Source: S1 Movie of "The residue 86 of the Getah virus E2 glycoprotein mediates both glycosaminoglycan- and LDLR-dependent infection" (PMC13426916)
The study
Getah virus is a mosquito-borne alphavirus. The authors use reverse genetics to change one amino acid of its E2 surface glycoprotein, histidine 86 to tyrosine (H86Y), and test what this does to infection in cell cultures and mice.

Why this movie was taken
It follows infection in real time in live ST (swine testis) cells inoculated at 0.01 MOI. Left panel, labelled WT-EGFP: virus with the parental E2. Right panel, labelled H86Y-EGFP: virus with the substitution. Both carry an EGFP reporter downstream of the viral subgenomic promoter, fused to the N-terminus of the Cap protein, so green reports viral gene expression in infected cells. There is no separate marker for uninfected cells. Imaged on an EVOS FL Auto2 microscope for 36 h, until 36 h post-inoculation. A small counter at the top left of each panel runs from Timepoint 1 to Timepoint 36; probably about one per hour, but the interval is not stated. No scale bar is visible in the frames supplied.

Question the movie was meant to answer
How does the EGFP signal in each panel change over time, and how do the two viruses compare?

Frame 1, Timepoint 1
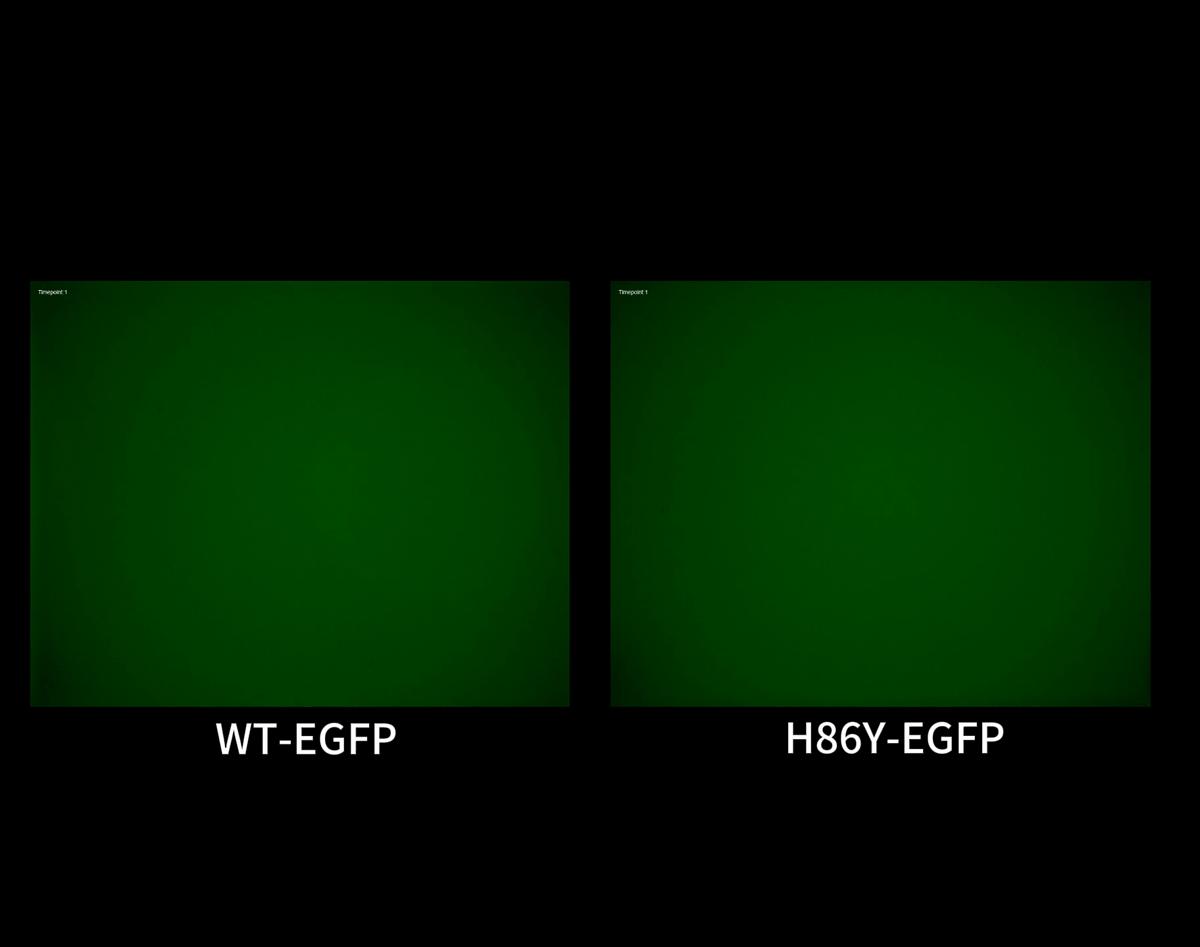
The system is a layer of swine testis cells just exposed to Getah virus, and neither population yet shows viral gene expression. Each panel has only a smooth, diffuse background with no cell-shaped EGFP signal, so the glow probably comes from medium and optics. The cells themselves cannot be seen, because only infected cells carry a marker.

From other alphavirus work, E2 spikes bind attachment factors and receptors, the particle is endocytosed, and acid triggers E1 to fuse the membranes. The released genome is translated into a replicase, which copies it through a minus strand and then transcribes the subgenomic RNA encoding the structural proteins. EGFP fused to Cap is made from that RNA, so it reports that entry and replication have succeeded; a dark cell may be uninfected or still at an earlier step.

At 0.01 MOI, roughly one cell in a hundred should be infected at first, so most later signal would have to come from progeny spreading between cells. The experiment asks whether H86Y changes that course. Because E2 acts in attachment, entry and budding, a difference could appear as the number of early positive cells, the timing or the rate of spread. At this point the two viruses are indistinguishable.

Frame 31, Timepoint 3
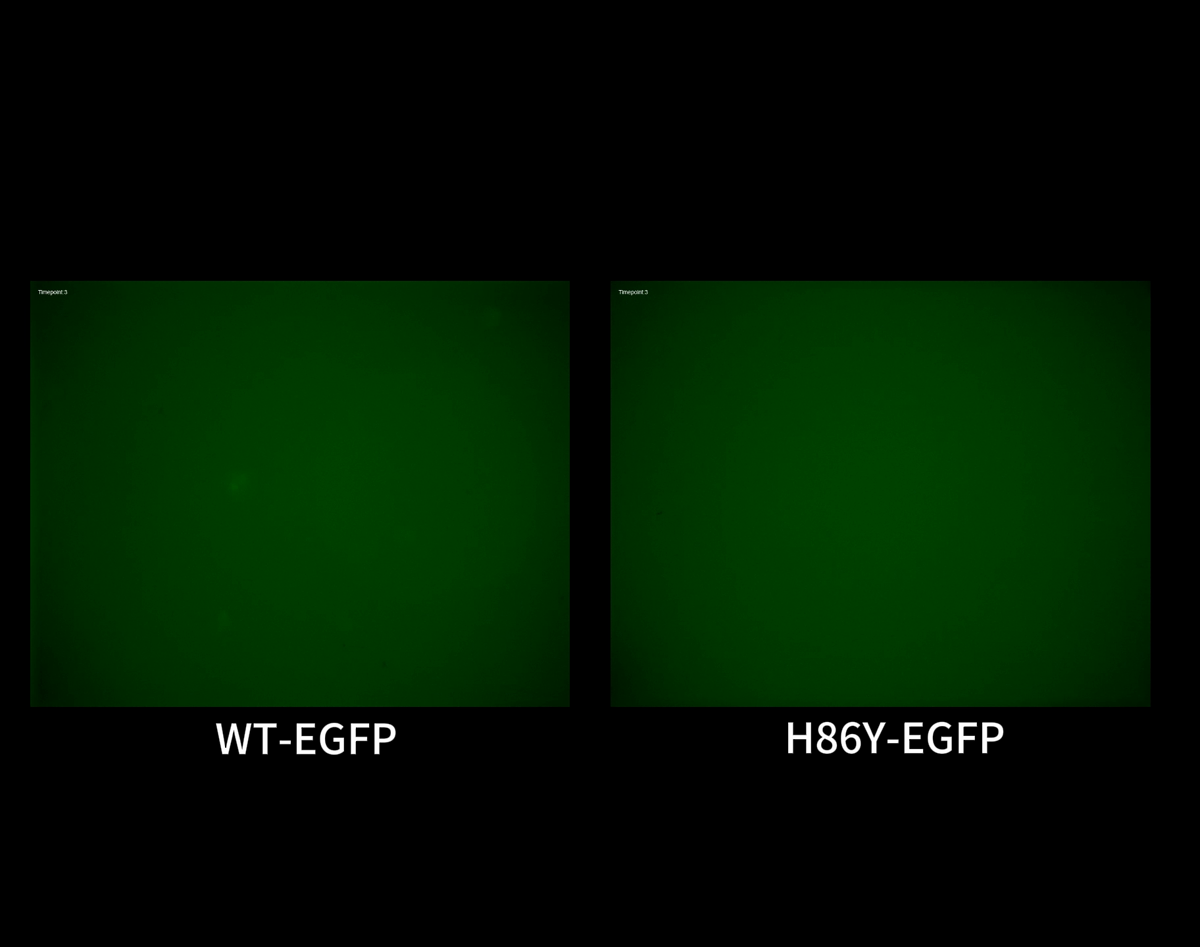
A few WT-infected cells may now be starting to make structural protein: two faint, blurred patches, and perhaps a third, have appeared at Timepoint 3 where nothing stood out before. The H86Y population still shows no cell-like EGFP.

If timepoints are about hourly, this fits the alphavirus cycle known from other work, in which the replicase switches within a few hours from copying minus strands to making mainly genomic and subgenomic RNA. Cap-EGFP must then build up, and its fluorophore mature, before a cell outshines the background. Such cells would most likely have been infected by the inoculum, since there has been little time for progeny to bud, enter new cells and express EGFP there.

The patches are so dim and diffuse that floating, autofluorescent dead cells could also explain them; infected cells should stay in place and brighten. With so few candidates, chance could produce this difference, so it does not yet show that H86Y is slower.

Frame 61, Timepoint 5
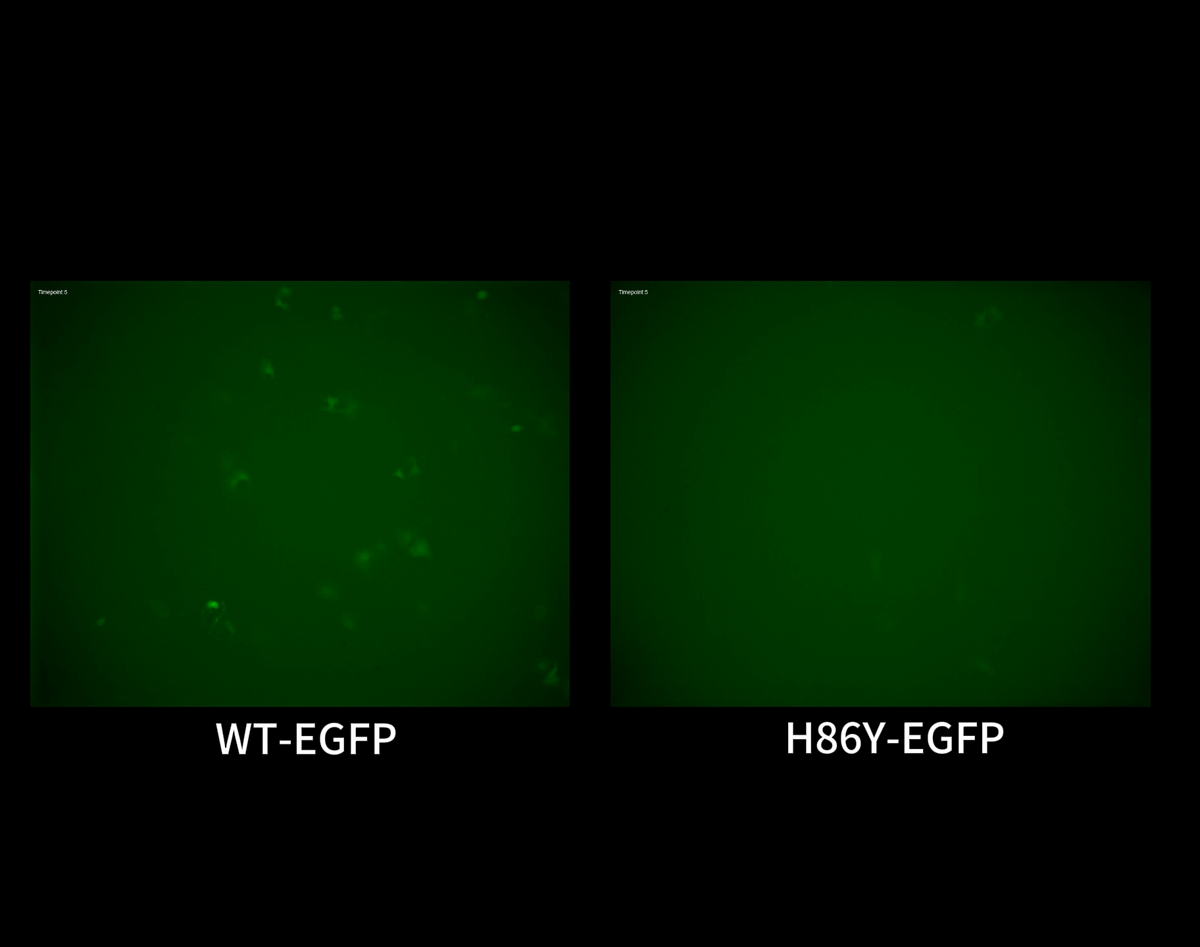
WT-infected cells are now clearly producing structural protein, and more switch on at each timepoint: roughly ten are visible at Timepoint 4 and about twenty at Timepoint 5. The two main patches doubted earlier stayed in place and brightened, so they were most likely infected cells rather than floating debris. The third, weaker patch also brightened but shifted toward the field edge by about one compact-cell diameter per timepoint, so it may be a motile cell, or loosely attached. Several cells show EGFP as a crescent around a darker centre, perhaps Cap-EGFP in cytoplasm beside the nucleus.

The positive cells are scattered, singly or in small groups, as expected if separate inoculum particles founded most infections and reached detectable expression at different times. Some paired cells could be sisters or neighbours infected early, but spread is not yet demonstrated.

The H86Y population lags: one faint patch and a few barely detectable ones appear only at Timepoint 5. Since E2 is not part of the replicase, fewer or slower entries are a plausible cause. A lower effective dose or variation between single fields could look the same.

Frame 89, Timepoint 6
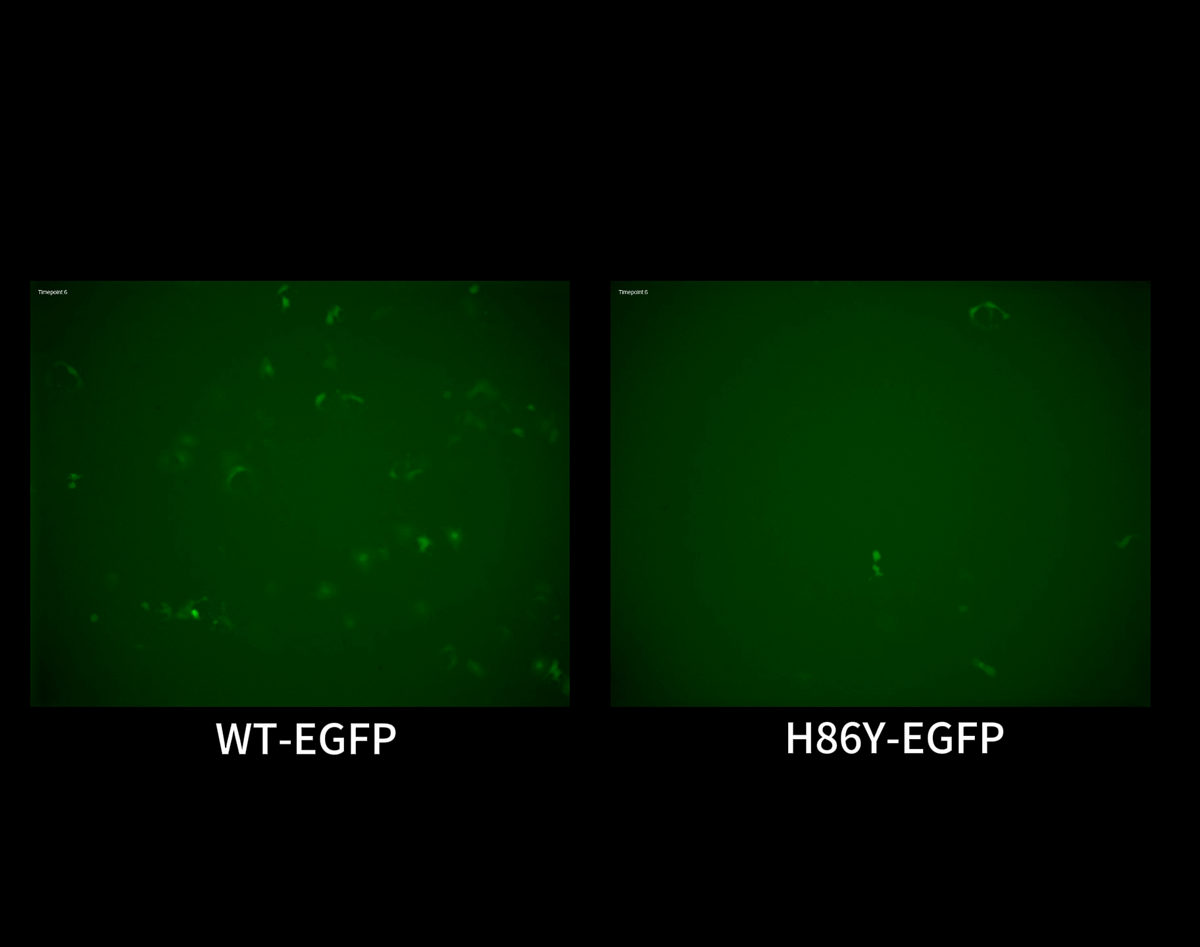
Both viruses are now in the rising phase of structural-protein expression, with many more WT-infected cells. Positive WT cells have risen from about twenty to roughly forty, and many earlier ones have brightened or changed shape. Several newcomers lie far from other positives, suggesting late-expressing inoculum infections. Others cluster beside the brightest cell, where local spread is possible, though a second round of entry and reporter expression would be early if timepoints are hourly.

The faint H86Y patches were real infections: most brightened in place, and with a new cell at the field's edge make about five positive sites. One went from barely detectable to a bright pair in one timepoint, so some H86Y cells express strongly once started. That weakly favours fewer or later productive entries over impaired gene expression, but a lower dose still fits.

Some dark centres inside crescents exceed whole compact positive cells, so my nucleus reading is doubtful; cells may be curving around neighbours or gaps.

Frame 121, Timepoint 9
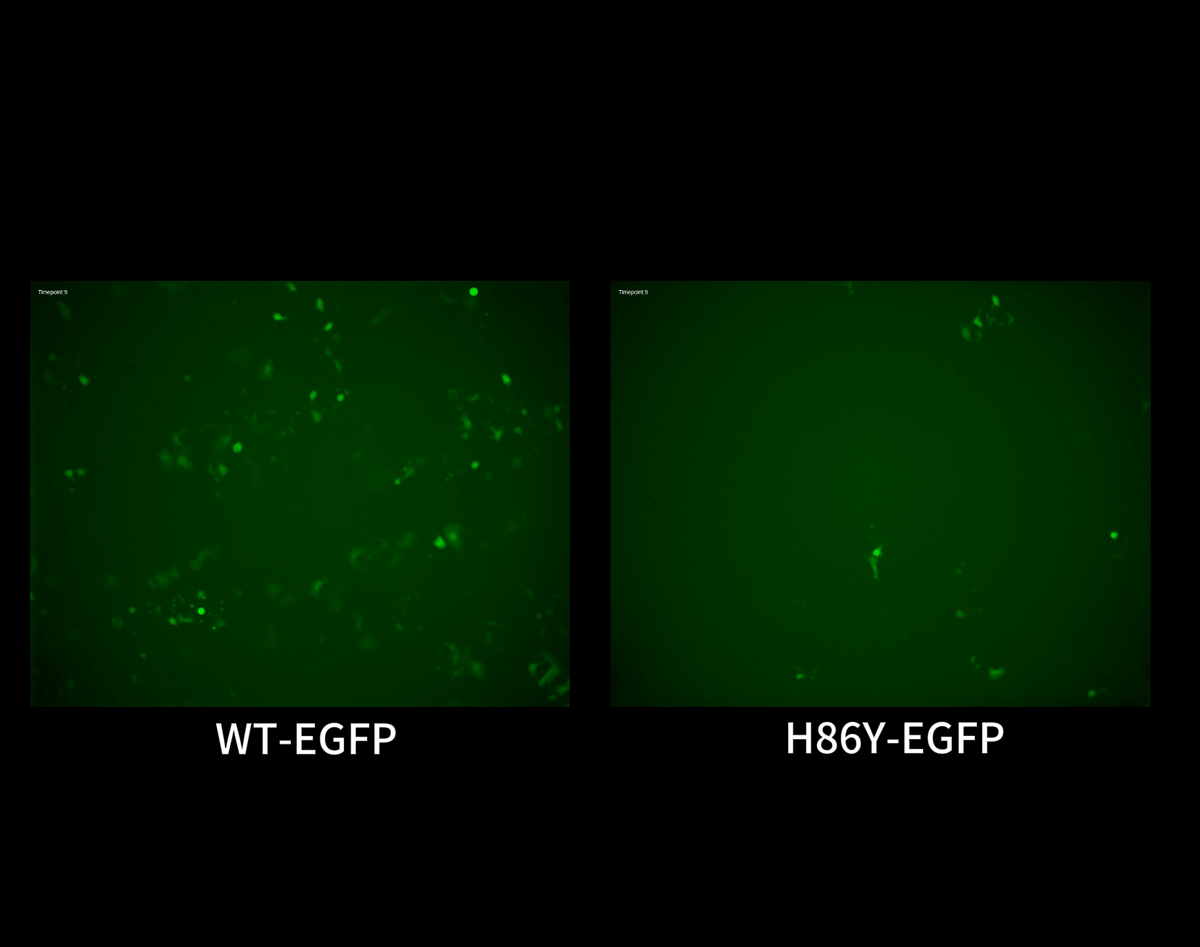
WT infection is moving from switching on structural-protein synthesis to changing its host cells. Positive WT cells rise to roughly seventy or more, and several early ones contract into compact, bright bodies: one by Timepoint 7, others at 8 and 9, including an elongated cell that draws in at 9. This is probably early cytopathic rounding; alphaviruses shut off host synthesis and often trigger apoptosis. Mitotic rounding could look similar, and rounding itself concentrates Cap-EGFP signal. Small bright specks around one rounded cell may be blebs or fragments.

New positives gather around older ones, which makes a second round of infection more plausible, though sister cells and late inoculum infections remain possible.

H86Y reaches only about ten positive sites, but its edge cell and one of the central pair also become compact and bright, so established infections seem to progress similarly. That strengthens the case for fewer productive entries or less spread.

One WT crescent pair has resolved into two separate cells, further weakening my nucleus reading.

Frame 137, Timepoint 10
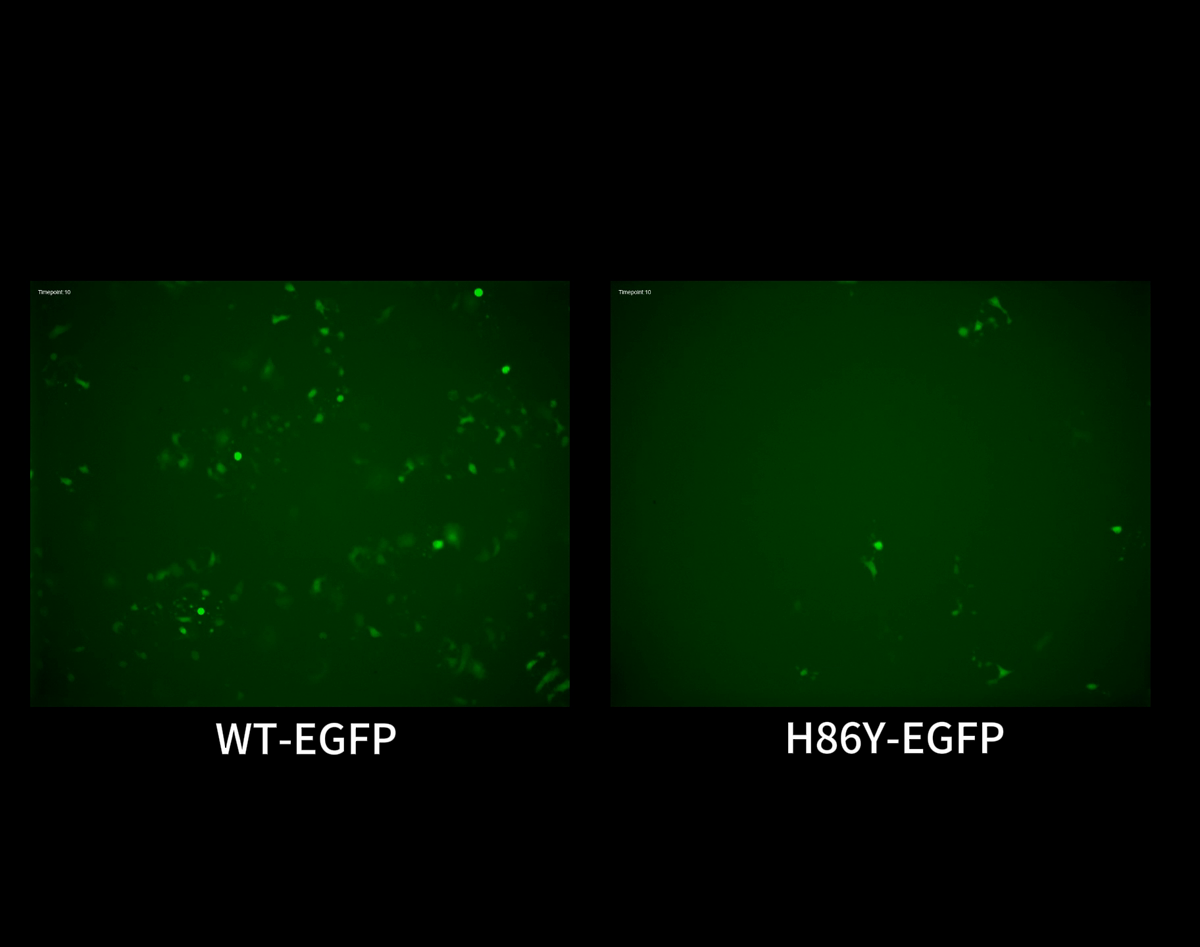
WT infection keeps recruiting cells while earlier-infected ones diverge in shape. Several new or newly brightened WT cells appear, many next to established positives, especially around the rounded cell in the lower left cluster. That is what local progeny spread would produce, though late inoculum infections still fit. Two irregular bright WT cells have drawn into compact, brighter bodies, consistent with cytopathic rounding as attachments are lost.

My earlier use of compact shape as a sign of cytopathic progression was too strong: one compact WT cell and the compact H86Y edge cell have both become elongated again. Such reversibility fits normal motility or division better than death, so only persistent rounding or loss of the cell would be convincing.

H86Y gains a few faint positives, mostly in the lower right of its field near existing ones, but stays far sparser. One of its central pair rounds up further, and another cell extends processes, so infected H86Y cells remain active; the main difference is still their number.

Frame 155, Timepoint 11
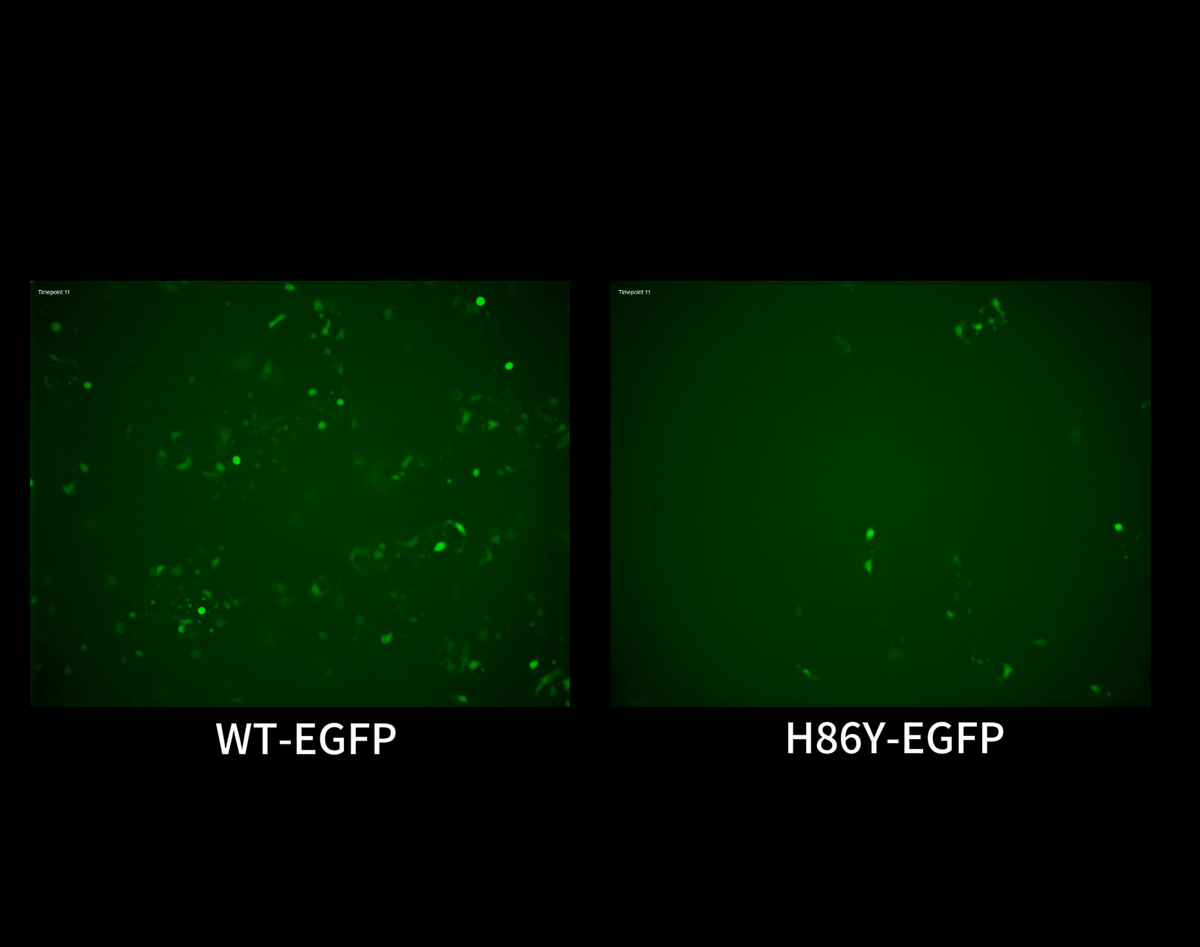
WT infection is still recruiting cells while those already positive change shape. Detectable WT bodies rise from about 120 to 140, mostly as faint sites beside existing signal crossing detection, which fits local spread or late inoculum expression, although some small bodies may be parts of one cell. Several irregular WT cells have drawn in, including one near the upper left edge and one low in the field's right half. Four compact, bright WT cells stayed round with little displacement, so persistent rounding, the stronger sign of cytopathic effect, is building, though none has yet been lost. The blurred cell beside the bright central-right one now forms a sharp, thin crescent around a dark space; it probably flattened or moved around an unlabelled neighbour or gap, although refocusing could contribute.

H86Y still recruits cells slowly: a few faint positives appear, some far from established ones, suggesting late inoculum infections or carriage of progeny through the medium. Its upper group gains or brightens members, where local spread or division is possible. The lower central cell shortens and the process-bearing cell retracts, so infected H86Y cells remodel much as WT cells do. The persisting gap in number still points to productive entry or spread, or to dose.

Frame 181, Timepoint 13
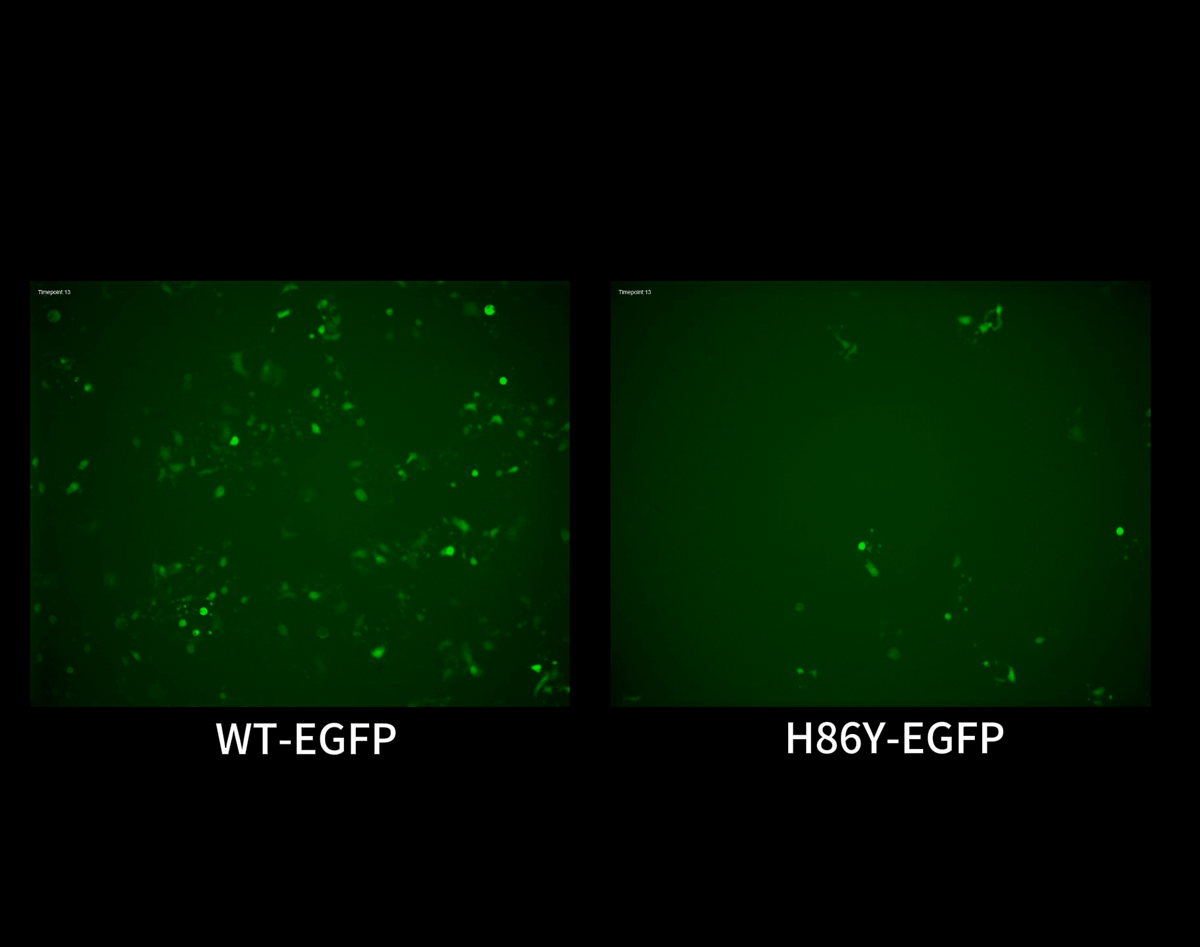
WT infection is still recruiting cells, and those already positive are remodelling rapidly. More WT cells cross detection, mostly filling in around established positives in the upper centre and central-right cluster, which favours local progeny spread without excluding late inoculum infections. One diffuse WT cell in mid-field becomes a crescent at Timepoint 12 and a compact, brighter oval at 13, probably contraction concentrating its Cap-EGFP. The thin crescent likewise shrinks to a small body, then broadens again.

I overstated persistent rounding for one of the four round WT cells: the central-left one turns spindle-shaped at Timepoint 12 before drawing in again, so it was still adherent or motile. The other three stay round. The uppermost of them gains small dark areas in its signal by 13 while its outline stays circular, so it may be forming vacuoles or blebs that exclude Cap-EGFP. Rounding alone does not yet mean death.

H86Y gains few positives. One cell of its central pair compacts, with small bodies beside it that could be blebs, while cells in the upper groups extend or branch. Established H86Y infections thus stay active and strongly expressing; the deficit remains in their number.

